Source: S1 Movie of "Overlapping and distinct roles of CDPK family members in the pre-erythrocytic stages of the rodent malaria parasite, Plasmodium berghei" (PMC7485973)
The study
The authors tag CDPK1, CDPK4 or CDPK5 with an auxin-induced degron, so that adding auxin (IAA) degrades the tagged protein, and examine sporozoites and liver stages. Ostir1 is the isogenic control line: it expresses the auxin receptor OsTIR1 but has no tagged protein.

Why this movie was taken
It is the untreated half of a control for effects of IAA itself. Ostir1 sporozoites, dissected from mosquito salivary glands, were kept 90 min at room temperature with vehicle only (1% ethanol), mixed with BSA, spun onto an optical-bottom 96-well plate and filmed live at 37°C with a 20x objective on a Nikon A1R microscope. Single grey panel, apparently transmitted light; no fluorescent marker is stated for this movie. The methods give 90 frames at 1 Hz, so about 90 s. No clock or scale bar is visible. The other objects in the field are not identified by the paper.

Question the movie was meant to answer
How do control sporozoites behave on the substrate during the recording, without IAA?

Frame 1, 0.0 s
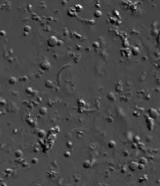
A salivary-gland sporozoite is a slender, polarised cell held in a crescent by its pellicle and subpellicular microtubules. In other work, albumin and warmth raise its calcium, and micronemes at the apical end then secrete adhesins such as TRAP. Actin filaments and myosin A, anchored to the inner membrane complex, push these adhesins rearward. The cell glides forward without changing shape, usually in circles on flat substrates at about 1–2 µm/s. CDPKs help relay the calcium signal, which is why the study degrades them. This line has OsTIR1 but no degron-tagged kinase and received only ethanol, so its motor and kinases should be intact, and the movie sets the baseline for any effect of IAA itself.

The clearest sporozoite lies left of centre as a smooth, thin arc, apparently settled along the substrate, with the curvature that would favour a circular path. Two thin rods, each touching a granular clump, one near the top and one just below the centre, are probably sporozoites too, perhaps attached or trapped there. The surrounding spheres and granular aggregates are probably mosquito gland material carried over from dissection. One frame cannot show whether any parasite is gliding, waving from one attached end or idle, nor which end is apical.

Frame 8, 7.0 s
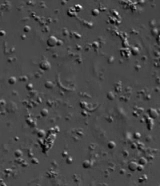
The clearest sporozoite is actively gliding. It stays a fixed crescent while travelling round one small circle, left to bottom to right to top (counterclockwise here), about two laps by 7 s if no laps are missed between frames. A cell bound at one end would swing a free end about a fixed point, but this whole body follows a shared curved track. This fits actomyosin pushing adhesins rearward while new ones engage in front, so the pellicle's curvature sets the path. The leading end in this direction is presumably apical.

It advances roughly a body length per second, well above the usual 1–2 µm/s, so the true frame interval may be longer than labelled.

The rod below the centre is not trapped, as I suggested: it is a second sporozoite looping tightly beside the clump and perhaps tugging the loosely stuck granules. Its later direction is ambiguous at this sampling. The upper rod only shifts slightly at its far end, so it shows no gliding, while the loose small spheres merely jiggle, probably by Brownian motion.

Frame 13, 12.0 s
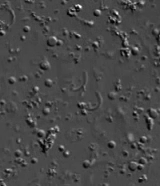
The first sporozoite keeps gliding at a steady rate, completing one counterclockwise lap in about four frames (7 to 11 s) on the same circle and with the same curvature. Such a repeatable path suggests that adhesin secretion, rearward transport and release at the back stay balanced, with no visible stalling.

The second sporozoite keeps looping past the clump. Its later positions (upper right, then beside the clump, then lower right) now favour counterclockwise travel too, at roughly two laps in 5 s if none are missed. The clump and the granules between the two parasites shift as the bodies pass, so the cells are probably pushing or dragging weakly stuck material.

A third sporozoite, partly outside the field, appears at the upper left edge by 9 s and advances counterclockwise. From 10 to 12 s it barely progresses, perhaps held by an adhesion that is slow to release or by the granules near its lower end.

The upper rod still shows no gliding, so motility varies even among untreated cells.

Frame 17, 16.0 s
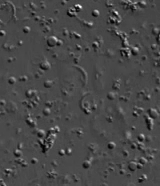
The first sporozoite keeps its motor running steadily: it passes from the lower right over the top, down the left side and along the bottom to the upper right, a little over one counterclockwise lap on the same circle. Its crescent stays rigid, which supports an even supply and release of adhesins.

The second sporozoite again changes place by nearly half its smaller circle per frame. If it travels counterclockwise it makes about one and a half laps, though sampling this coarse cannot prove the direction. Granules at its track end up rearranged, so the moving body probably exerts enough force to shove or drag them without losing its grip on the substrate.

The third sporozoite is slowed rather than stopped. It creeps counterclockwise by only part of a body length while its rear end trails, perhaps because rear adhesions detach slowly. Unequal adhesion turnover could thus explain different speeds among cells with intact kinases. The upper rod still does not glide.

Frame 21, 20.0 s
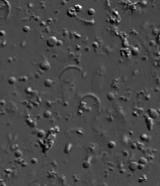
The second sporozoite appears to be hauling a load. From 17 to 19 s the granular clump stays at the same end of its arc and moves around the circle with it, from the bottom to the upper right to the left. By 20 s the cell has swept on over the top while the clump stays at the left, so the hold has apparently broken. This shared motion strengthens the case for counterclockwise travel, about one and two-thirds laps, and makes the loaded end the rear. In other work, sporozoites carry surface-bound particles to the rear on adhesins before shedding them; the same process, or simple sticking, could act here. The load causes no obvious slowing.

The first sporozoite completes a little over one lap on its usual circle, so its motor output remains steady. The third shifts largely sideways, and its rear leaves its earlier place, perhaps as a weak adhesion gives way. The upper rod only flexes beside its clump.

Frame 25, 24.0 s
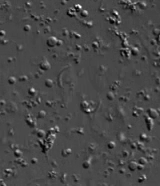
The first sporozoite's motor still runs evenly: the crescent goes from the top, down the left, along the bottom and up the right to the upper left. That is slightly more than one counterclockwise lap on the same circle, with no change in curvature.

The second sporozoite also keeps looping. If counterclockwise, it makes a little over one and a half laps but in uneven steps, the shortest from 21 to 22 s, when its rear lies against the clump. That contact may slow it briefly, though the coarse sampling leaves this uncertain. The clump is now turned and reshaped inside the circle rather than carried around it, so the firm hold seen earlier has not returned; the passing body probably just pushes or tugs it.

The third sporozoite is gone by 21 s and does not reappear. It may have freed its sticky adhesions and glided out of the field, or detached and drifted out of focus.

The upper rod still does not glide.

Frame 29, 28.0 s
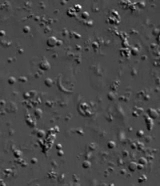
The first sporozoite's motor shows no sign of tiring. Its rigid crescent passes from the left along the bottom, up the right and over the top to the lower left, slightly more than one counterclockwise lap, the same pace as in earlier intervals. Such constancy suggests that new adhesions keep forming at the front as fast as old ones let go at the rear.

The second sporozoite also keeps circling, with about one and three-quarter counterclockwise laps if none are missed, slightly more than in the four seconds before and again in unequal steps. It now runs around the granular clump, which turns and changes shape but stays inside the loop. The cell therefore probably only brushes or tugs it, having not regained the firm hold that let it haul the clump earlier, and the contact costs it no pace.

Loose spheres below merely separate and rotate as a pair, while most other granules stay put, so flow cannot explain the parasites' circling. The third sporozoite has not returned, and the upper rod, if it is a sporozoite, still does not glide.

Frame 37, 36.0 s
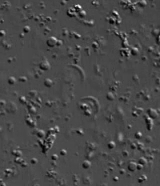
Both circling sporozoites keep their motors running at similar output, and their different lap rates come mainly from curvature. The first completes about two and a half counterclockwise laps on its usual circle. The second, whose loop is about three-quarters as wide, makes roughly three and a half if it too travels counterclockwise, still stepping nearly half a lap per frame. That works out to similar distances along the path, so the second cell's tighter bend, probably set by its pellicle and how it sits on the substrate, shortens each lap.

The first is slightly faster than in the few seconds before, by roughly a tenth, while the second holds the rate it had from 24 to 28 s. So small a change in one cell may be ordinary variation in adhesin supply and release, and does not point to warming or another influence acting on both.

The second cell passes around its clump without hauling it away, so contact remains weak and costs little speed. The upper rod still does not glide, and the third sporozoite has not returned.

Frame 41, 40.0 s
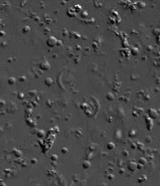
The first sporozoite glides a little faster than before 28 s. It goes from upper right to left, bottom and back to upper right in three frames, where a lap took about three and a half on average before, then on to the left: about one and a third counterclockwise laps on an unchanged circle. The second swaps sides each frame, making a little under two laps if counterclockwise, although steps this close to half a lap cannot show direction.

Over these four frames the first is roughly a sixth, and the second roughly a tenth, quicker than its own average up to 28 s. Both are near the upper end of their range, so a shared cause such as warming or altered frame timing is possible, but so short a burst also fits ordinary fluctuation in adhesin delivery and release. The steady curvature suggests the pellicle still sets the path while only the pace changes.

The clump hardly moves or turns as the second cell passes around it, so they now seem to make little or no effective contact. The upper rod still does not glide.

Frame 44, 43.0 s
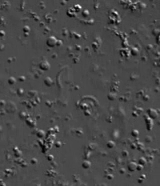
Both circling sporozoites drop back slightly from their quickest stretch. The first cell's rigid crescent goes from the left along the bottom to the upper right, then back to the upper left, just under one counterclockwise lap in three frames, only a little quicker than its average up to 28 s. The second makes about one and a quarter laps if counterclockwise, again in uneven steps, with the longest from 41 to 42 s, which is no faster than its own average up to 28 s. The rise seen from 36 to 40 s was therefore mostly a brief fluctuation, at least in the second cell. The simplest reading is that adhesin supply and release vary modestly around a steady output; three coarse steps cannot show more.

A small chain of granules at the lower right of the first cell's track is rearranged, leaving one compact granule after the cell passes. It probably sweeps such weakly stuck material aside without losing adhesion.

The clump inside the second cell's loop barely moves, the upper rod still does not glide, and the third sporozoite has not returned.

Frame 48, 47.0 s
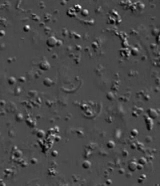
The first sporozoite keeps its motor running at about a third of a lap per frame, a little above its average up to 28 s. It passes from the left along the bottom to the upper right, back to the upper left and again to the bottom, about one and a third counterclockwise laps with unchanged curvature. A small granule at the lower right of its track moves about a third of a body length in the direction of travel as the cell passes, then stays behind. The parasite probably pushes or briefly drags it, with too weak a hold to carry it around. The granule's small steps independently favour counterclockwise travel, since they are too short to be mistaken for movement the other way.

The second sporozoite makes about one and two-thirds laps if counterclockwise, again in uneven steps. This is close to its average since the start, so its quicker stretch from 36 to 40 s has not lasted. The clump inside its loop barely moves, so drag from hauling is not what brought the pace back.

The upper rod still does not glide, and the third sporozoite has not returned.

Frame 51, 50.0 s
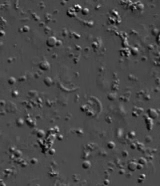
Both sporozoites keep gliding at about the pace of the previous few seconds. The first takes its rigid crescent from the bottom up the right, over to the upper left and back to the bottom, just under one counterclockwise lap in three frames, so its adhesins are presumably still delivered, engaged and released without stalling. A small granule on the right of its path ends slightly farther along in the direction of travel, which again suggests a brief push or drag with too weak a hold to carry it.

The second sporozoite makes about one and a quarter laps if counterclockwise. Its first step is clearly the shortest, with later ones nearing half a lap, so uneven adhesion release remains possible, though not proven at this sampling. As its leading end reaches the top of the loop, the loose row of granules beside the clump is rearranged and a small upright pair is left outside the loop, probably displaced by the passing body. The main clump barely moves.

The upper rod only shifts at its free end and still does not glide.

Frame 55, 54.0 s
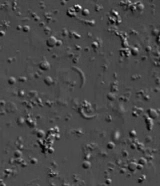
The second sporozoite has probably caught its clump again. Until 51 s the granules stay mostly inside the lower left of its loop. At 52 s they are pressed against the body along the bottom. At 53 s they trail below its right end, and by 54 s they sit at the upper left, beside its left end. With counterclockwise travel both of those ends are the rear, so this resembles the hauling at 17–19 s, when the load also rode at the back. Adhesins drawn rearward by myosin could carry the granules there, or they may simply stick; two frames cannot show how firm the hold is. The cell still covers about one and two-thirds laps, so the load costs its motor little.

The first sporozoite, with nothing attached, makes about one and a third laps on the same circle, from the bottom round once and on to the right, so its adhesion turnover remains steady. The upper rod still does not glide.

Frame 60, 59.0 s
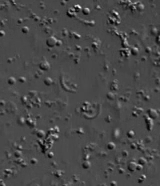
The second sporozoite is now hauling its clump persistently, confirming the renewed contact suggested at 54 s. At 55 s the granules lie inside the loop, with their attachment unclear. From 56 to 59 s they meet the same end of the arc in each frame: its top when the cell is on the left, then its lower left, its right end over the top, and its left end along the bottom. With counterclockwise travel that end is always the rear, where myosin-driven adhesins should deliver bound material. Failure to release it there might explain why the load stays on, though simple stickiness remains possible. The clump also turns as it is carried, so the hold is probably flexible.

The cell makes about two laps, the same rate as just before, so its motor has force to spare. The unloaded first sporozoite makes about one and a half laps on its usual circle, close to its recent pace. The upper rod still does not glide.

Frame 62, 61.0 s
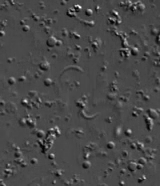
The second sporozoite has apparently lost its hold on the clump, so the persistent hauling described at 59 s does not continue. At 60 s the cell has swept over the top, but the clump remains near its earlier place, inside the loop and under the left half of the body. With counterclockwise travel that is the leading side, no longer the rear. By 61 s the cell lies along the bottom, with the clump touching its rear from just above and displaced by only a fraction of a body length. Rear adhesins may have been shed, for example by surface proteolysis known from other work, or a simple sticky contact may have given way. The touch at 61 s could be re-capture or just passing.

The cell still makes nearly one lap, so losing the load does not noticeably change its pace. The first sporozoite covers about two-thirds of a lap, from lower left to right to top, keeping its recent rate. The upper rod still does not glide.

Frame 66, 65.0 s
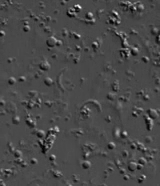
The second sporozoite is again gliding without its load, and the touch seen at 61 s led only to a brief tug. Between 61 and 62 s the clump shifts by a fraction of a body length into the loop, roughly the way the passing rear was heading, then stays nearly in place to 65 s and is not carried off when it meets the rear at 64 s. Contact alone is therefore not enough for hauling; a firm load probably needs enough adhesin bonds, or enough stickiness, to beat the clump's own hold on the substrate. The cell makes about one and a half laps if counterclockwise, so losing the load brings no gain in pace and drag was not limiting.

The first sporozoite now handles a small granule of its own. The granule sits at the leading end at 62 s, along the body at 63 s and at the rear end at 64 s, and is left behind at 65 s. It also ends about a third to half of a body length farther along the track in the direction of travel, so it was briefly dragged and not just passed. This is the order expected if adhesins bind at the front and are released at the back, though simple sticking could do the same. The cell makes about one and a quarter laps without slowing.

The upper rod still does not glide, though a loose sphere has drifted against it.

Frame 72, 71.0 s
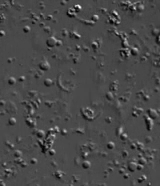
Both sporozoites hold much the same motor output, and the second does so without picking up its load again. The first makes just over two counterclockwise laps on its usual circle, returning to the left side every three frames, at the upper end of its usual range. Its small granule meets the leading end at 66 s, lies against the inner side of the body at 67 s and is left at the top of the track by 68 s, a further step in the direction of travel. Each contact seems to move the granule part of the way before it is released, so the hold is weak and brief.

The second makes about two and a half laps if counterclockwise, with somewhat uneven steps. Allowing for its smaller loop, it covers nearly the same path length as its neighbour, which again suggests that curvature, more than motor output, sets their different lap rates.

The clump touches the second cell's presumed rear at 66 s and looks briefly drawn out, then stays inside the loop, turning and changing shape as the body passes. By 71 s the cell curls closely around its lower side. Repeated contact without capture supports the idea that hauling needs a firmer bond than touching provides.

The upper rod still does not glide. The loose sphere has moved along it to the far end, more likely by drift than by active transport.

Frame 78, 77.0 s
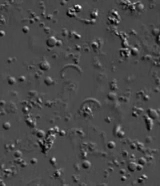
The first sporozoite is still gliding on its usual circle but has probably eased off slightly. Its rigid crescent goes from the lower left round once and on to the top, about one and two-thirds counterclockwise laps, where the previous six seconds gave just over two. That is close to its pace before 28 s. The steps never approach a stop and the curvature is unchanged, so it has not stalled. Its small granule is shifted from the top to the upper left, again the way the cell travels, and meets the leading end at 77 s. The second sporozoite holds its rate at about two and a half laps, if counterclockwise. A dip in only one cell argues against cooling or frame timing and suggests local differences in adhesin supply or release, although such small changes are hard to measure here.

The granular clump stays inside the second cell's loop, turning but not carried. At 77 s it lies by the end that should be leading, so it is not a rear-held load.

The upper rod still does not glide. Loose spheres beside the lower-left aggregate shift in different directions with no parasite near them, which fits Brownian motion or slipping contacts.

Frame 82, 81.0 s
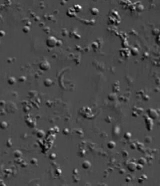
The second sporozoite seems to meet resistance for a moment, then recovers, while its neighbour keeps an even pace. It goes from the top to the bottom, then only to the right side by 79 s, over the top at 80 s and back to the bottom: about 1.6 laps, near its recent average. The two shorter steps, from bottom to right to top, are well under half a lap, so they support counterclockwise travel more directly than most earlier sampling. At 79 s the rear end curls against the granular clump, as in the short step at 21–22 s, so drag or slow adhesion release there may explain the delay. The clump stays behind, so the contact did not become hauling.

The first sporozoite makes about one and a quarter laps on its usual circle, slightly faster than just before. Its earlier easing was therefore small and not the start of a stop.

The loose sphere separates from the far end of the upper rod, suggesting weak contact; the rod still does not glide.

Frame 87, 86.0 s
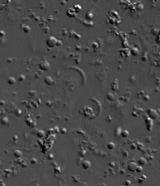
Both circling sporozoites are still gliding without fatigue near the end of the recording, so a control cell's motor can run through dozens of laps. The first passes from the left along the bottom to the upper right and repeats this exactly three frames later, about one and two-thirds counterclockwise laps. This is its usual faster pace, confirming that the easing near 77 s was brief.

The second makes a little over two laps if counterclockwise, slightly quicker than just before, so the hesitation at 79 s left no lasting effect. The granular clump stays inside the lower left of its loop, touching the presumed rear at 86 s without having been carried. Adhesion release there is probably keeping up with delivery.

The upper rod still does not glide. A loose sphere near the lower-left aggregate drifts away by about its own diameter with no parasite nearby, consistent with diffusion. Sustained circling in some parasites, not in every one, is thus the untreated baseline.

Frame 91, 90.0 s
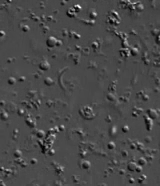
The first sporozoite's motor is still running at full pace as the recording ends. Its rigid crescent goes from the upper right to the left, bottom and back to the upper right in three frames, then on to the left, about one and a third counterclockwise laps. That brings it to roughly 28 laps on nearly one circle, so adhesin supply, rearward transport and release have kept up throughout.

The second sporozoite makes about one and two-thirds laps if counterclockwise, roughly 38 since the start. Its shortest step, from right to top between 86 and 87 s, is well under half a lap and supports that direction, which is also the one sporozoites mainly take on flat supports in other work (PMC12884444). It curls around its clump without carrying it.

The upper rod never glided, whether dead, not activated or not a parasite. Vehicle-treated control sporozoites can thus sustain circular gliding, with variation between cells. Advancing about a body length per frame suggests that the frame interval exceeds 1 s, so pace here is best read as relative.

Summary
Sporozoites glide when calcium signalling, relayed partly by CDPKs, triggers adhesin secretion at the apical end. Actin and myosin A then push the substrate-bound adhesins rearward, while the stiff pellicle keeps the cell crescent-shaped and so bends its path into a circle. That mechanism is known from other work; the movie shows its output.

One sporozoite circled counterclockwise from the first seconds to 90 s, making roughly 28 laps on nearly one track. A second looped about 38 times on a smaller circle, probably also counterclockwise, although coarse sampling leaves its direction less certain. It carried a granular clump at its presumed rear at 17–19 s and 56–59 s, then lost it each time. The first shifted a small granule stepwise along its track, mainly at 42–49 s and 62–77 s. A third crept counterclockwise at the upper left edge from 9 s, shifted sideways by 20 s and was gone at 21 s. After 28 s the first cell was about a tenth faster on average, while the second showed no lasting change. The first eased briefly near 77 s and the second at 79 s. An upper rod, perhaps a sporozoite, never glided.

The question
Untreated control sporozoites can glide in sustained circles for the whole recording. The movie answers this clearly for two cells: successive frames from 0 to 12 s establish whole-body travel along a curved track, and 86–90 s shows that it persists. Behaviour varies, since the third cell moved slowly (9–20 s) and the rod stayed put.

The answer is only partial for the population. Two or three clear parasites in one field give no motile fraction, and without a confirmed frame interval or scale, speed is only relative. A body length per frame would be far above the 1–2 µm/s known on glass (PMC12884444) if frames were 1 s apart. Vehicle-treated sporozoites in two of the study's other recordings also lap in roughly three to four frames, so the quick pace is not peculiar to this field and may reflect frame timing. The movie alone cannot show whether IAA has an effect; that needs the matched treated recording.

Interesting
First, the second sporozoite hauls a clump at its presumed rear (17–19 s, 56–59 s) without obvious slowing, yet touches it at other times without capture. The first passes a granule from its leading end to its rear at 62–64 s and leaves it farther along the track. This could mean that bound adhesins carry cargo rearward until they are shed, and that the motor has spare force; debris and beads are known to move rearward on sporozoites (PMC12884444). I am fairly sure of the hauling, less of the mechanism. Coated beads in an optical trap, with wild-type and cleavage-resistant TRAP, would test it.

Second, the two cells travel similar path lengths but lap at different rates (about 28 against 38 laps, on loops differing in width by about a quarter), so curvature may set lap rate while motor output is similar. Confidence is moderate, from only two cells. Tracking many cells at high frame rate would test whether speed is independent of curvature.

Third, the first cell gains about a tenth in pace after 28 s, but the second laps at the same average rate before and after. That argues against warming or frame timing, which should affect both, and for modest differences in adhesin supply or release within each cell. Confidence is low; frame timestamps and more cells would settle it.

